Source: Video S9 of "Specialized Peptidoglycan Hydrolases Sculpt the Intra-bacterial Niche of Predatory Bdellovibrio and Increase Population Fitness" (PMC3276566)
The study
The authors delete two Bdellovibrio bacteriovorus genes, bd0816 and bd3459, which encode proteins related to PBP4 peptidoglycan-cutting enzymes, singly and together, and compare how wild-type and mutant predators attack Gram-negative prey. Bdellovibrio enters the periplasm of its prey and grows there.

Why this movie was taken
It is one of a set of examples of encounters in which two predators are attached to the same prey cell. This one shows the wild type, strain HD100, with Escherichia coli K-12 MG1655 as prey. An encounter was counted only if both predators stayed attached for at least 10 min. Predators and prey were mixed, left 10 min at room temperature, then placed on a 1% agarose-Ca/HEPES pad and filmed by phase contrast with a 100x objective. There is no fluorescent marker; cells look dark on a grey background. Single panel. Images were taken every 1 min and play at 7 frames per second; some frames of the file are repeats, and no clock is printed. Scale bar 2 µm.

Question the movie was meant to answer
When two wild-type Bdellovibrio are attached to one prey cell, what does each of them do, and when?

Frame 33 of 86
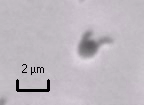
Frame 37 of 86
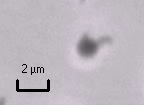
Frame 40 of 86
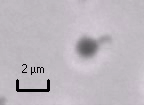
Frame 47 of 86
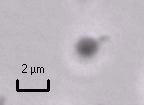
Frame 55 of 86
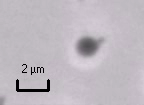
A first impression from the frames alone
Two wild-type predators enter one already-rounded prey in strict sequence, and the first entry does not exclude the second. The flank predator shortens and vanishes into the prey (frames 33-40). The second keeps most of its projection during that time, then shortens at its own site and is gone by frame 69. No stub returns and no freed cell appears through frame 85. From other work, prey rounding by Bd0816 and Bd3459 is thought to keep later predators out, yet this prey was round minutes before the second cell clearly shortened. Inference: exclusion may act on attachment or pore initiation, not on a predator that is already attached and engaged.

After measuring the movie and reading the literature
Two predators enter one rounded prey in turn
In this one wild-type encounter two Bdellovibrio enter one E. coli cell in turn, the second starting 1-2 minutes after the first is inside; this is the published 'tailgating' example, and the paper's counts (only one enters in 73.8% of 42 pairs) show that being attached early does not usually let the second in.

Two wild-type Bdellovibrio are already fixed to one short E. coli cell when Video S9 begins. First, what cannot be tested: when each attached, when each breached the wall, and what stopped or allowed the second. Phase contrast shows only length and shape, in one encounter.

The 86 file frames hold about 25 one-minute images. The prey rounds first, its axis ratio falling from 1.38 to 1.08 by frame 26, before either predator clearly shortens. The flank predator then disappears by frame 40. The end predator keeps its reach meanwhile (24.9 to 24.5 px), begins to shorten 1-2 min later and is gone by frame 69. By one rule the entries take 3-4 and 5-6 min. No stub returns and no cell is freed. One measurement speaks against strict sequence: the end predator's darkness starts falling while the first is still entering, though focus changes there too.

So the observation is real, and it is what the authors filmed. The S9 legend says the second predator starts just as the first completes invasion, and calls it tailgating. The paper counts it in 9.5% of 42 wild-type pairs, with gaps of 0-5 min, mean 1.25, which matches the 1-2 min here.

The first reader inferred that exclusion acts on attachment or pore initiation and spares predators already attached and engaged. The attachment half is contradicted: every pair counted had been attached for at least 10 min, and 73.8% of the 42 still gave one entry. In S7 the neighbour is present in 32 of 32 images, the last about 17 min after the first predator is inside. A round prey is not unusual either: wild type never entered E. coli before rounding it. Of two other wild-type pairs opened, none repeats the strict sequence: S7 excludes, S8 is synchronous.

What survives is narrow. A predator that has begun to breach the wall may be committed to entry; nearly matched timing explains one encounter equally well. I also asked whether the second entry is slowed by a softened wall, as the authors' leverage idea might suggest. It is not distinctive: the first entry in S7 takes 6-7 min and a synchronous entry in S8 takes 5-7. 

My searches found no other paper that times paired entries, but they cover titles and abstracts only.

Verdict: true observation, already reported and counted; interpretation not supported; low interest.

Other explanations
1. Attached predators are exempt from exclusion. For: S9, 1 event. Against: 73.8% of 42 wild-type pairs, and S7. Under 3%. 
2. Predators that have begun to breach the wall are committed; only the others are excluded. For: 1-2 min gap here, short 0-5 min wild-type gaps. Missing test: a marker of the breach, and first-contact times; neither exists in these movies. Not excluded, about 25%. 
3. Rounding itself does not exclude; another barrier does. For: here prey is round (1.08) before either entry. Against: wild-type E. coli normally rounds before and during entry and no wild type entered before rounding; exclusion falls in the enzyme mutants. About 7%. 
4. The second predator detached or tilted out of plane. For: repeated focus jumps. Against: fixed base, steady recession over seven images at different foci, nothing freed; but there is no z-stack or label, so entry itself is inferred from disappearance. About 4%. 
5. A softened wall slows the second entry. Tested and came out against: by one rule the second takes 5-6 min, the first 3-4, but the FIRST entry in S7 takes 6-7 and a synchronous S8 entry 5-7. About 8%.

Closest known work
Nearest: PMC3276566 (opened, source): same event, same movie, named and counted. Left as new: only my per-minute lengths for this one encounter. 
PMC4686830 (opened passages): same group restates that the endopeptidases prevent entry by a second predator; no paired timing in the passages returned. 
PMC11003981 (opened passages): rounded, dead, empty bdelloplasts in an adhesin mutant, so rounding can occur without entry; no paired entry in those passages. 
PMC10482364 and PMC10294633 (opened by keyword): nothing on double entry returned. PMC10127604 and PMC4237445: search entries only, not opened.

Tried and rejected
Counting every frame change as a new image (31): six are 12-frame compression refreshes. Slower second entry: rejected after timing all entries by one rule. Detachment or tilt: steady recession at a fixed site. Connected-tip tracking of the S7 bystander flickers because its thin neck falls below threshold; replaced by fixed-box darkness, positive in 32 of 32 images. The S8 left predator could not be timed reliably (tip reading 13-20 px before entry). S12 is crowded and was read by eye only.

